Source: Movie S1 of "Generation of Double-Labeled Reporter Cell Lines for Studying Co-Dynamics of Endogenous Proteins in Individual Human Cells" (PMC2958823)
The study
The authors tag proteins at their own gene loci in H1299 human non-small cell lung carcinoma cells by inserting a fluorescent protein sequence as a new exon, then follow the tagged proteins in single living cells by time-lapse microscopy. The test case is the thioredoxin antioxidant system: thioredoxin 1 (Trx) carries CFP (monomeric Cerulean) and thioredoxin reductase 1 (TrxR1) carries YFP. The cells also carry mCherry tags used to outline cells and nuclei.

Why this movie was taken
It follows Trx in the double-labeled cells before and after addition of 10 µM camptothecin (CPT), a drug that evokes oxidative stress. Only the cyan channel (Trx-CFP) is shown, in a single panel; brightness reports the amount and location of tagged Trx. Widefield fluorescence, 20× magnification, one frame every 20 min for 38 h. The printed clock (h:min) runs from -02:00 to 36:00, with the drug added at 00:00. No scale bar.

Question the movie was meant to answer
Does the level or distribution of Trx-CFP within individual cells change after CPT, and if so, how and when?

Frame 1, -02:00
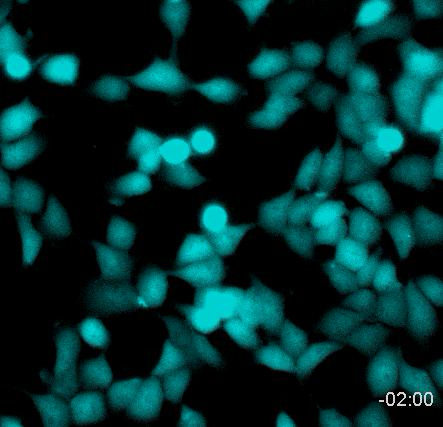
These H1299 lung carcinoma cells make thioredoxin 1 (Trx) from its own locus with CFP spliced in, so the signal reports the amount and location of the tagged protein under native control. Trx is a small protein that reduces disulfides in target proteins, including peroxiredoxins that remove peroxide; TrxR1 then recharges it with electrons from NADPH. Camptothecin, due in two hours, traps topoisomerase I on DNA, which causes breaks during replication and evokes oxidative stress. In other cells, such stress can raise Trx or send it into the nucleus, so both level and location matter here.

For now the culture is an unstressed baseline. Most cells are spread and attached, many in close-packed islands, some with tapering processes reaching toward neighbours. Trx fills each cell diffusely, with no dark nucleus and no sharply brighter one, so it probably occupies both compartments, although widefield light from cytoplasm above and below the nucleus could hide a modest difference. Neighbouring spread cells differ in brightness, probably reflecting both Trx content and cell thickness. The few very bright, smooth spheres are probably cells rounded for mitosis, though detached or dying cells could look similar; rounding stacks more Trx in the light path, so their brightness need not mean more protein.

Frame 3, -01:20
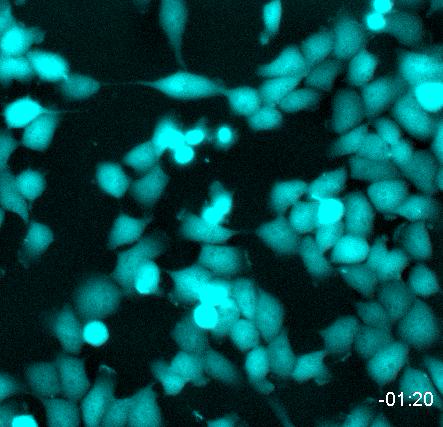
The culture is proliferating: several of the bright spheres divide here, which confirms they were mitotic cells rather than dying ones. In the open area at mid-field, the isolated sphere becomes two touching round cells by -01:40 that have moved apart by -01:20, and the sphere below it splits into a pair still pressed together. A cell near the upper edge rounds up and then divides within these 40 minutes, while others are newly rounded, including one in the right-hand island.

Each pair looks similarly bright, as expected if a soluble protein like Trx is shared out with the cytoplasm, though saturation hides small differences. One pair in the upper right, separated by -01:40, has dimmed close to its neighbours by -01:20, probably as the daughters reattach and flatten. That supports cell thickness, not a burst of Trx, as the main cause of mitotic brightness.

Empty background also brightened after the first frame, so the general rise is not evidence of more Trx. Trx remains diffuse in the spread cells.

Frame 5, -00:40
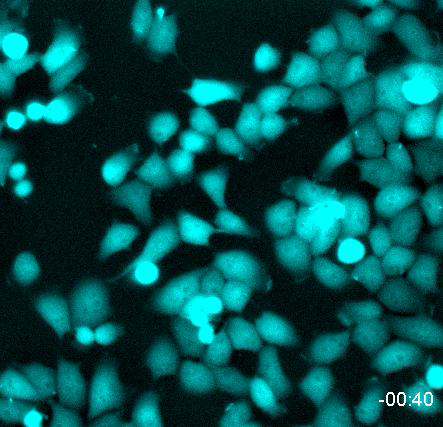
The daughters of recent divisions are reattaching and spreading, and their Trx signal falls toward interphase brightness as they do. The four bright round cells clustered in the open mid-field at -01:00 are flatter and much dimmer by -00:40, and the pair below them has spread into tapered cells. Twenty minutes is probably too short for Trx synthesis or degradation to explain such a drop, so thinning of the light path remains the better account. The converse fits too: the long spindle-shaped cell above withdraws its processes, shortens and brightens.

Mitotic entry continues. Near the left edge, a cell still attached at -01:20 is round at -01:00 and two cells by -00:40, while a bright cell above it also gives a pair. The lone sphere at lower left divides by -01:00. Another cell, in the right-hand island, has newly rounded.

Spread cells still show diffuse Trx without clear nuclear enrichment, so the pre-drug baseline includes large, reversible brightness swings tied to division and shape.

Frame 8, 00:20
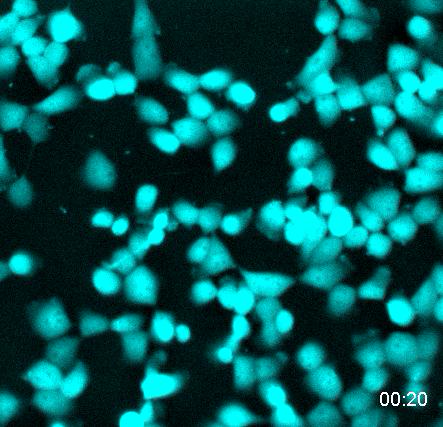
The culture contracts around drug addition. At 00:00 most cells were spread and in contact. By 00:20 many are compact or rounded, the right-hand island has opened into gaps, and Trx-CFP looks brighter in many cells. The nuclei shrink in outline too, by about a sixth in the companion nuclear channel. The broad layout persists, but neighbours have moved as far as they otherwise do in about an hour, so the clock probably hides a longer pause, or handling itself displaced them. Individual cells cannot be matched safely across this step.

Camptothecin can trap topoisomerase I within minutes, but a culture-wide retraction is more probably a reaction to handling (cooling, flow or medium exchange) that loosened adhesion. A direct drug effect cannot be excluded without a mock-addition control. As in mitosis, contraction lengthens the light path, so the brightening is not evidence of Trx induction. Rounding likewise hides any nuclear shift.

Until 00:00 division looked normal. The sphere in the right-hand island split by -00:20 and its daughters then dimmed, while another below it became a pair by 00:00. The shortened spindle-shaped cell became a sphere, supporting mitotic entry.

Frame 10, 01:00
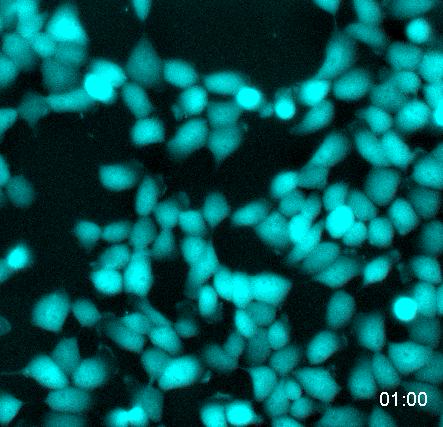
The cells recover from the contraction by respreading and rebuilding contacts, which supports a passing response to handling rather than a progressive effect of camptothecin. Many compact cells are already broader and dimmer by 00:40. By 01:00 they are elongated or polygonal, and gaps in the right-hand island have partly closed. Faint ruffled fringes at some margins suggest actin-driven protrusions that renew adhesion.

Trx-CFP falls as the cells flatten: the small bright pair left of mid-field becomes two broader cells close to their neighbours' brightness. A drop this fast fits a shorter light path better than Trx breakdown, and it weakens any reading of the 00:20 brightening as induction. Trx remains diffuse without clear nuclear enrichment, although soft focus at 00:40 would hide a subtle shift.

Not every bright, smooth cell is mitotic. An oval cell toward the lower right becomes a sphere by 00:40 and is strongly refractile in the companion transmitted-light movie, as expected in mitosis. The large bright cell in the right-hand island is instead attached and polygonal there, with a compact nucleus, so its saturated Trx-CFP hides an interphase shape. Recovery of shape does not mean the drug is inactive; DNA damage could already be building unseen.

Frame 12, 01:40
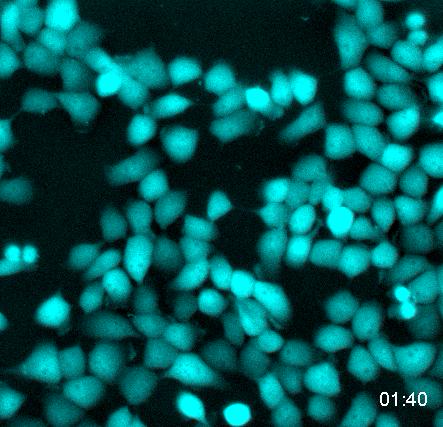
Camptothecin has not stopped cells from finishing mitosis. The oval cell toward the lower right that rounded up after drug addition is a touching pair by 01:20, confirming it was mitotic, and round cells near the left edge and in the upper right corner give pairs by 01:40. This fits the drug's known dependence on S phase: cells already past replication when it arrived would carry few replication-linked breaks and could divide before a G2 checkpoint drained the supply. The large bright cell in the right-hand island does not divide, but it is still attached, with a compact nucleus in the companion channels, so it has probably not yet entered mitosis.

Elsewhere the cells keep respreading and re-forming contacts, with smoother, broader outlines in the right-hand island. Spread cells show no uniform rise in Trx and no clear nuclear accumulation. Small dark spots in some lower cells may be nucleoli or vacuoles; if nucleoli, they would support Trx being present in the surrounding nucleoplasm. So far, no Trx response separable from shape is visible.

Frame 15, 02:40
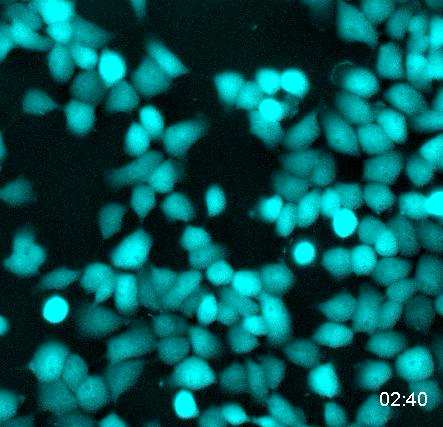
Cells are still entering mitosis two hours into camptothecin, so the G2 checkpoint has not closed fully. The polygonal cell at lower left pulls in its corners by 02:00 and is a sphere by 02:20. A cell at the edge of the right-hand island rounds over the same period, with faint strands around it that are probably retraction fibres. Both had probably passed S phase when the drug arrived. The large bright cell inside the island is only now starting to round: in the companion transmitted-light movie it is still polygonal at 02:20 and smoother by 02:40.

Cytokinesis and respreading also continue. The sphere at the bottom edge divides by 02:00, and its daughters flatten and lose most of their brightness by 02:40. The pairs near the left edge and in the lower right dim as they reattach, consistent with Trx light-path thinning.

Trx shows no general rise. Some spread cells look slightly brighter centrally, around small dark spots, but the centre is also the thickest region, so nuclear accumulation is not established.

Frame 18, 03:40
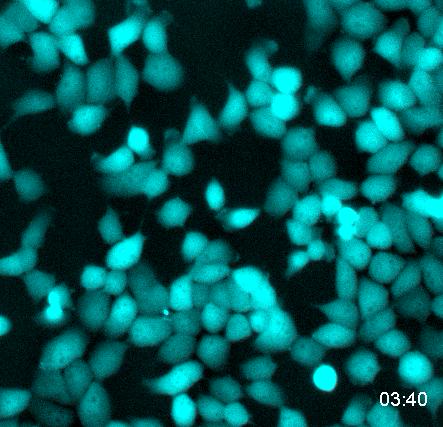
The large cell in the right-hand island now completes a mitosis of ordinary length. In the companion movies it becomes a refractile sphere with its nuclear marker spread through the cell at 03:00, as expected after nuclear envelope breakdown, and is a touching pair by 03:20. Only its saturated Trx-CFP made it look round for hours beforehand. Whether its chromosomes separated properly cannot be seen. The two cells that rounded by 02:20 also divide: the lower-left one elongates by 03:00 and is a pair by 03:20, while the one at the island edge has split by 03:00 and its daughters are spreading and dimming by 03:40. A lower-right polygonal cell rounds by 03:40, so mitotic entry continues more than three hours into the drug.

Motility has also recovered. At the island edge, one cell extends a thin, ruffled front and moves into the open gap, probably by actin-driven crawling, so camptothecin has not yet impaired movement.

Trx shows no shared rise or clear nuclear shift; its brightest cells remain compact or rounded ones, or attached cells thick or Trx-rich enough to saturate.

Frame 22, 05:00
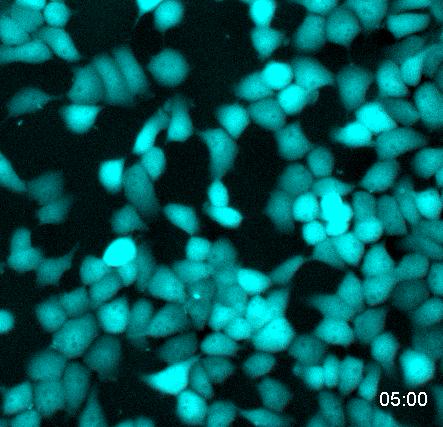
Mitotic entry seems to be thinning out, as expected if camptothecin-damaged cells are being held before mitosis, though one field gives too few events to prove it. The lower-right cell that rounded by 03:40 was mitotic: it divides by 04:20, and by 05:00 its daughters have widened and dimmed close to their neighbours. I find no new mitotic cell after it. The tapered cell left of mid-field withdraws its processes by 04:40 and is a bright oval at 05:00, but in the companion movies it is flat, attached and has one crescent-shaped nucleus, so it is an interphase cell with a strong Trx signal.

The daughters from the right-hand island flatten within about an hour of cleavage in transmitted light, yet remain bright in Trx-CFP because they stay small and packed against neighbours. Brightness here therefore reports crowding and Trx content together, not failure to reattach.

Crawling continues: a triangular cell above the open mid-field sends out a ruffled front by 04:00, then elongates behind it and reaches two compact cells by 05:00.

Trx still varies mainly with shape, with no shared rise or clear nuclear shift five hours into the drug.

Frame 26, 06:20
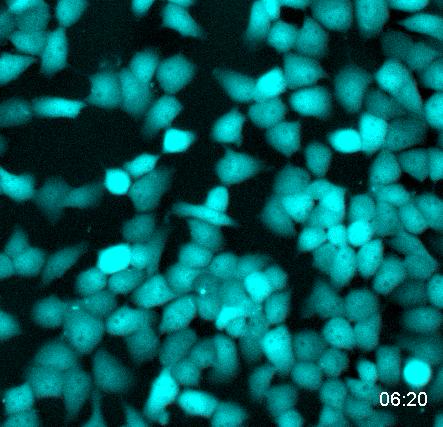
Cell division has probably stopped: no cleavage is visible in these 80 minutes, in Trx-CFP or in the companion transmitted-light movie. That fits camptothecin-damaged cells being held before mitosis; in ovarian carcinoma cells, camptothecin shifts cells into G2/M from about 4 h, independently of p53 (PMC2062955). The bright oval left of mid-field becomes more angular by 06:20 and is simply a contracted, attached interphase cell. The lower-right polygonal cell becomes a sphere by 06:20, so some entry may persist, although its nuclear marker has not clearly spread to fill it.

Motility remains strong. One elongated cell above the open mid-field withdraws its ruffled end by 05:20, pushes a dim lobe out sideways by 05:40, then pulls it in by 06:20. Its neighbour briefly extends small lobes and elongates. These reversals probably reflect actomyosin contraction and competing protrusions rather than death, since both bodies stay intact.

The tightly packed daughters in the right-hand island dim as they spread apart between 05:40 and 06:00, consistent with relief of crowding. Trx still tracks shape, with no shared rise or clear nuclear shift.

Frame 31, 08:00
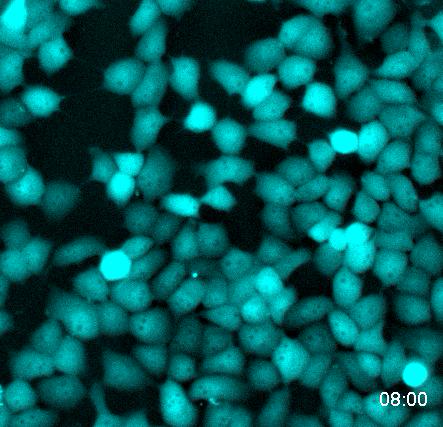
Division appears stalled in this field: no clear cleavage is visible across another 100 minutes, strengthening the case that camptothecin-damaged cells are being held before mitosis. The lower-right cell looks like an unbroken sphere in Trx-CFP since 06:20. In transmitted light it is rounded, with a bright rim by 07:20, but its nuclear marker does not reach the cell edge as it did in the earlier mitoses. Retraction is therefore at least as likely as mitotic entry, and a clean division is excluded. The bright oval left of mid-field is angular, attached and undivided after three hours.

Interphase cells remain intact and motile. In the open mid-field, the long thin cell pulls in its tapered ends by 07:00, while its compact neighbour becomes triangular and dims by 07:20, with only a narrow contact left between them. The small bright cell above shifts through the gap without spreading.

Trx still tracks shape. Dark spots, probably nucleoli, fit some nuclear Trx, but no shared rise or clear nuclear shift is evident at eight hours.

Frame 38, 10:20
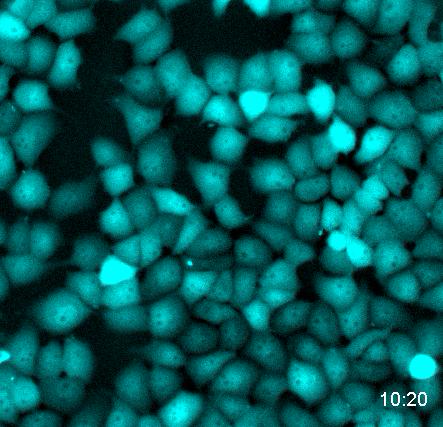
Division still appears stalled: I can follow no clear cleavage through this interval, and nuclei in the companion channel stay near 135-140 from 04:20 to 10:20. This strengthens the case that camptothecin damage is holding cells before mitosis. The lower-right cell stays a smooth, undivided sphere in Trx-CFP, but in transmitted light it is already polygonal and attached by 08:40. It is therefore not held in mitosis: it is an interphase cell thick or Trx-rich enough to saturate. At the lower-left edge, a bright body at 08:20 becomes ragged by 08:40 and later shrinks, possibly a blebbing, dying cell, though it is cut off by the field.

Interphase cells keep adhering and crawling. The small bright cell in the open mid-field joins the row above by 09:20 and dims as it broadens. Left of it, a compact cell stretches downward and leaves its partner.

Some angular, attached cells stay bright, so they may hold more Trx or simply be thicker. A few flat cells look brighter centrally around dark spots, but neither a shared rise nor nuclear entry is established.

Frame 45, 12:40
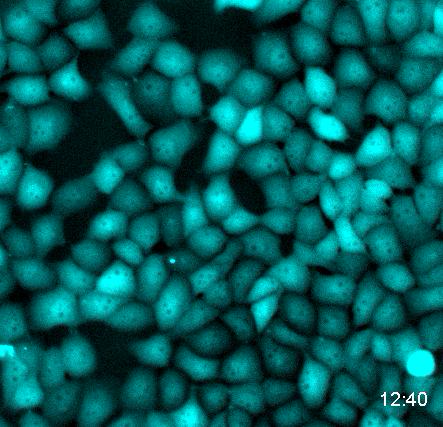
The culture still shows no clear cleavage, so the division stall now extends over about eight hours, as expected if camptothecin damage holds cells before mitosis. The lower-right cell remains round and undivided in Trx-CFP, but in transmitted light its lower edge is flattened and attached, which argues against both a prolonged mitosis and detachment.

Interphase cells keep rearranging contacts. In the open mid-field, the compact cell below the upper row stretches down toward the triangular cell, while neighbours link around a shrinking oval gap by 12:00. At upper left, another triangular cell draws out into a narrow strip.

Several bright, compact cells lose Trx-CFP signal as they change shape: the bright pair in the right-hand island becomes tapered and dimmer between 11:20 and 12:20, and the bright angular cell at left dims as it broadens. Thickness therefore probably explains much of their brightness. Dark, probably nucleolar spots remain visible in many flat cells, but neither a shared Trx rise nor a nuclear shift is established.

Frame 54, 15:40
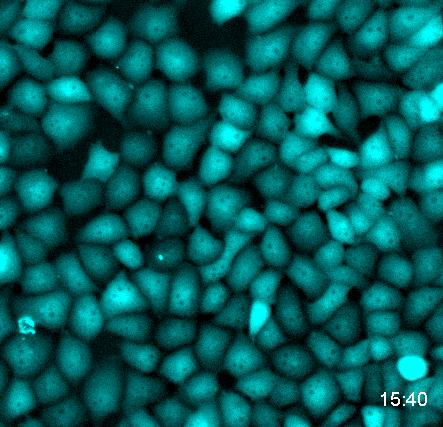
The cells are closing the remaining gaps by spreading and crawling rather than by dividing. The oval gap in mid-field narrows steadily from 13:20 and is only a slit by 15:20, as the cell on its left flank broadens over it. Cells cover about 85% of the field, up from 81% at 12:40, with no clear cleavage. Continued growth during a camptothecin-induced arrest could contribute.

The lower-right cell is polygonal and attached in transmitted light, with a visible nucleus, so its round Trx-CFP outline marks a thick interphase cell rather than mitosis or death. The ragged bright body at the left edge reappears over intact cells by 15:20 as a small, ring-like remnant, supporting the earlier suggestion of a dying cell.

Trx's partner gives a useful comparison. In the companion channel, TrxR1-YFP is now plainly brighter in the nucleus, its nuclear-to-perinuclear ratio rising from about 1.3 at 08:00 to 2.0. Trx rises over the nucleus by only about 14%, and the thinner rims of flattening cells could produce that. A modest Trx shift is possible but not established. No shared rise in Trx is visible.

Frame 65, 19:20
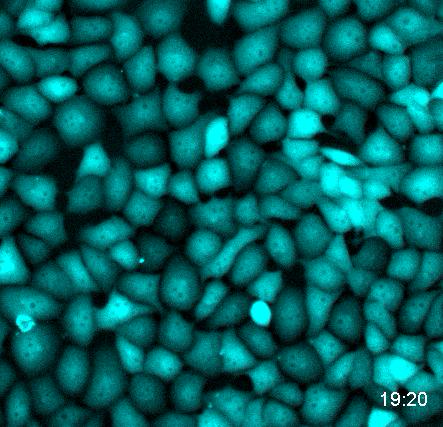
Cells in the right-hand island are contracting into a tighter cluster, probably by actomyosin tension or crowding. Its bodies begin to brighten and compact by 18:00 and overlap by 19:20, while gaps widen beside them. Overlap and thickness can explain this local Trx-CFP increase. New gaps elsewhere show that closure of the sheet is reversible.

A small, shared Trx rise also begins among cells that are not contracting. In tracked cells with unchanged nuclear size, the signal climbs about 7% over both nucleus and surrounding cytoplasm from 15:40, while perinuclear TrxR1 in the same cells does not. Light path alone should lift both, so some added Trx is probable, though no untreated control ties it to camptothecin.

The lower-right cell turns angular in Trx-CFP by 16:20, then dims by 19:20 without cleavage, so its long-attached shape now shows. The tapered bright cell below mid-field shortens into a smooth body by 19:20, but it keeps one compact nucleus and a dim rim in the companion movies, fitting contraction better than mitosis.

I can follow no clear division. Flat cells retain diffuse Trx around probable nucleoli, with no further nuclear shift.

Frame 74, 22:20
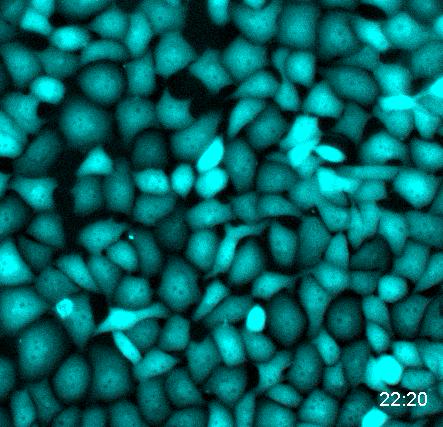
The culture is becoming more mixed: some cells contract into dense, bright bodies while others stay broad. In the right-hand island, two cells separated by a thin dark line at 20:20 close it and overlap by 22:00, and the slender cell beside them shortens. The lower part of that cluster relaxes instead, its overlapping cells thinning into dimmer strips. The tapered mid-field cell and two compact neighbours also brighten, and gaps above them widen. Contractility, weakened adhesion or camptothecin stress could drive this.

Much of the brightest signal coincides with compaction or overlap, but the rise is wider than that. Flat cells with steady nuclei gain about 9% Trx signal in three hours, with 46 of 70 up by more than 5% and only three down, while perinuclear TrxR1 hardly changes. The Trx signal summed over the field climbs by a similar amount without more cells. A modest accumulation of Trx is the best explanation, equal over nucleus and cytoplasm.

The smooth body below mid-field remains undivided with one compact nucleus, so it is not mitotic, and a bright lower-right cell rounds by 22:00. The ragged ring drifts over intact cells, as expected of a loose, dead remnant. I see no clear cleavage.

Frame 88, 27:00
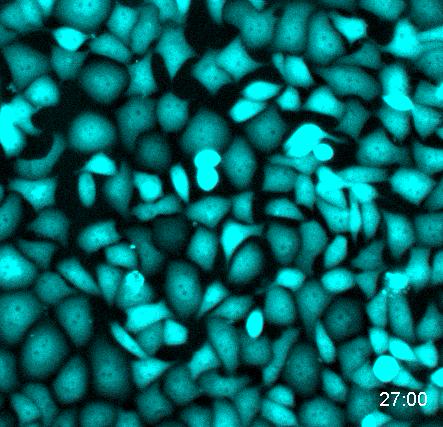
Death is now visible in the attached layer. Right of mid-field, the compact cell above the lower-right bright cell brightens and becomes a smooth sphere by 25:20, then turns ragged by 26:20 and sheds small Trx-bearing fragments by 27:00. Its nucleus condenses to a small bright body by 26:00 in the companion channel. Rounding, nuclear condensation and rapid fragmentation fit apoptosis, plausibly from camptothecin damage, though no caspase marker confirms it.

Other cells retract without breaking up: a left-edge cluster draws together and brightens by 24:40, opening a curved gap. In mid-field, two already separate bright cells round up against each other by 26:20, so their dumbbell shape is not a division. The body below mid-field has narrowed to an oval but remains undivided.

The tapered mid-field cell saturates by 24:40, and TrxR1 rises in it as well, so thickening probably contributes. Across intact flat cells, however, Trx has risen about 30% since 16:00, in 44 of 47 followed, while perinuclear TrxR1 stayed level. The rise is uneven and similar over nucleus and cytoplasm: more Trx, without further nuclear entry.

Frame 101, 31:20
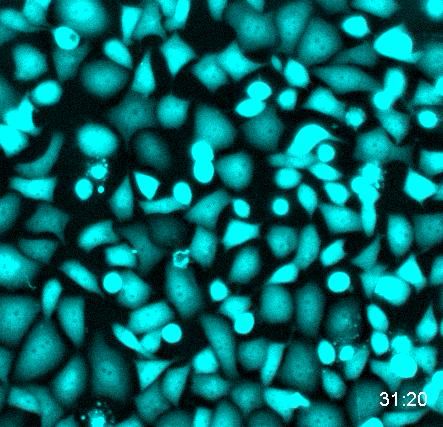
Death is spreading through the culture as more attached cells round up, shrink and break apart, probably by apoptosis following camptothecin damage. Left of mid-field, a compact cell brightens by 29:20 and is a knot with small Trx-bearing fragments by 30:00. Others fragment at the bottom edge by 29:20, in the lower right by 30:00 and in the right-hand island by 30:40. The lower-right debris then collapses to a small body with scattered fragments.

Other cells contract first: right of mid-field, a flat cell becomes an oval by 28:20 and a smaller, smooth sphere by 29:20, still undivided two hours later. Shrinkage without cleavage fits a dying cell better than mitosis, although a stalled mitosis remains possible.

Volume loss and rounding would concentrate Trx and lengthen its light path, so the brightening of these cells does not prove synthesis. The tapered mid-field cell has withdrawn its lower process into a compact, saturated block and can no longer be judged. In flat cells that stay intact the earlier Trx rise slows to about 5%, and signal summed over the field levels off, at least partly because more bodies saturate. Large flat cells remain comparatively dim around probable nucleoli, showing uneven sensitivity and no clear nuclear shift.

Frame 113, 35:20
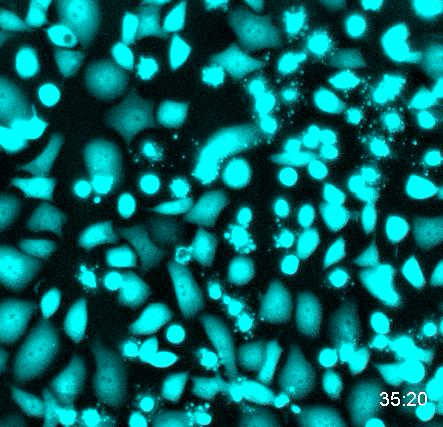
Apoptosis-like death now accelerates, most densely across the upper right, where many cells bleb into ragged bodies ringed by Trx-bearing fragments by 34:00. Camptothecin damage is the probable trigger; the near-synchrony suggests many cells crossed a death threshold at similar times.

The large flat cells were delayed, not necessarily resistant as I implied. One dim oval cell left of mid-field is intact at 34:00 but a small, bright, ragged body by 34:40; another, below the upper mid-field pair, collapses between 33:20 and 34:00. Such speed favours shrinkage and rounding over Trx synthesis. The smooth lower-right sphere turns ragged by 34:00, supporting death over stalled mitosis. The tapered mid-field cell blebs by 35:20, so its long brightening preceded death, though whether it gained Trx stays unresolved.

Flat survivors, mainly at lower left, keep diffuse Trx around probable nucleoli. High signal thus tracks compaction and death, with no clear nuclear shift.

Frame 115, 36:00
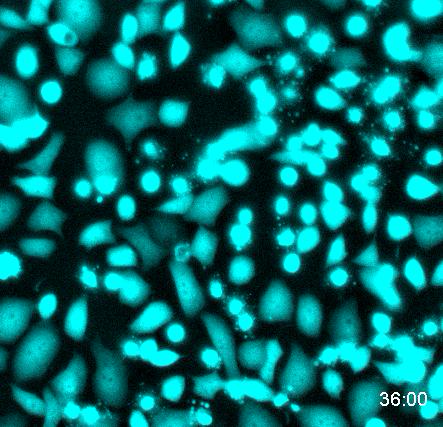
Apoptosis-like death continues to claim attached cells to the end of the movie, while earlier casualties pass from active blebbing to rounding. A broad left-edge cell, spread at 35:20, is a bright, ragged body ringed by Trx-bearing blebs or fragments by 35:40 and more compact by 36:00. A smooth lower-right sphere also turns ragged by 35:40. Conversely, the blebbing mid-field cell smooths out, and a ragged body near the upper edge becomes round. Blebs may be retracting as actomyosin activity fades, or being shed; softer focus hides small fragments. Some of what I called fragments were therefore probably still-attached blebs.

Flat survivors, mainly at lower left, stay undivided with diffuse Trx. Death after camptothecin is thus asynchronous, probably reflecting differences in damage and in survival proteins; earlier work found no measurable dependence on cell-cycle phase for this drug (PMC5341406).

Two Trx changes overlap by now. The very bright bodies reflect contraction and death, where thickness and saturation prevent measurement. The flat survivors carry the modest extra Trx gained after about 16:00, when TrxR1 around the nucleus did not rise. Lasting nuclear entry of Trx is not established here.

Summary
Thioredoxin (Trx) reduces oxidised proteins and is recharged by TrxR1 with electrons from NADPH. Camptothecin traps topoisomerase I, and replication turns those complexes into DNA breaks, with oxidative stress accompanying them.

Before the drug, H1299 cells crawled and divided with diffuse Trx-CFP, which brightened as they rounded for mitosis and dimmed as daughters respread. Cells contracted between 00:00 and 00:20 and largely respread by 01:00, probably a handling response. Mitoses, including newly started ones, finished by 04:20 and looked ordinary in length. After that I could follow no cleavage, and nuclear counts stayed near 140, which fits arrest before mitosis, probably of cells damaged during S phase.

Attached cells kept moving and flattened into a nearly closed sheet, covering 73% of the field at 08:00 and 85% from 15:40. Trx rose modestly in flat cells from about 16:00. Contraction then opened gaps. Apoptosis-like rounding, blebbing and fragmentation became clear by 25:20–27:00, spread by 31:20 and accelerated after about 33:20. At 36:00 very bright, compact bodies lay among intact flat cells, showing that individual cells reached death at different times.

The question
The movie, read with its companion channels, largely answers this for level. Per field, Trx-CFP is nearly steady from 01:00 to 16:00, then rises about 20% by 24:00 without more cells. In 47 flat cells with unchanged nuclei it rises about 30% from 16:00 to 27:00, in 44 of them, while TrxR1-YFP around the nucleus stays level. Summed widefield light depends little on thickness, so shape alone cannot explain this, if the display is linear. The far brighter bodies after 25:20 mainly reflect contraction and death, and saturate. Rounding at -00:40 and 00:20 shows how shape mimics induction.

Distribution is less certain. TrxR1 becomes plainly nuclear between 08:00 and 16:00. Trx, already present over the nucleus, gains only about 14% there, which flattening could explain. Other work in H1299 reports nuclear entry of both after an HSP90 inhibitor and after camptothecin (PMC5341406). Cells could not be matched across drug addition, where the field also moved, and no untreated control shows that the drug caused the rise.

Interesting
1. Trx and TrxR1 part ways: TrxR1 moves into the nucleus hours before Trx accumulates, and its total falls by about 15% from 08:00 to 16:00. Nuclear TrxR1 might recharge Trx already there, or the tags may be degraded or bleached at different rates. I am confident of the order, not the cause. A redox-state gel for Trx in nuclear and cytoplasmic fractions, with a bleaching and untreated control, would test it.

2. Many surviving cells are larger and flatter at 19:20 than at 08:00: coverage rises and nuclear area grows by about a tenth while cell number hardly changes. Growth may continue during arrest, so some Trx gain could be growth rather than stress induction. I am fairly sure of the larger footprint. Confocal volume, total protein per cell and a FUCCI reporter would separate these.

3. Death was densest in the upper right by 34:00, while many flat cells at lower left survived. Dying neighbours, contact tension or related cells sharing a fate could cluster death; chance remains possible with one field. Lineage tracking with a caspase reporter, spatial statistics across fields and varied plating density would test it.

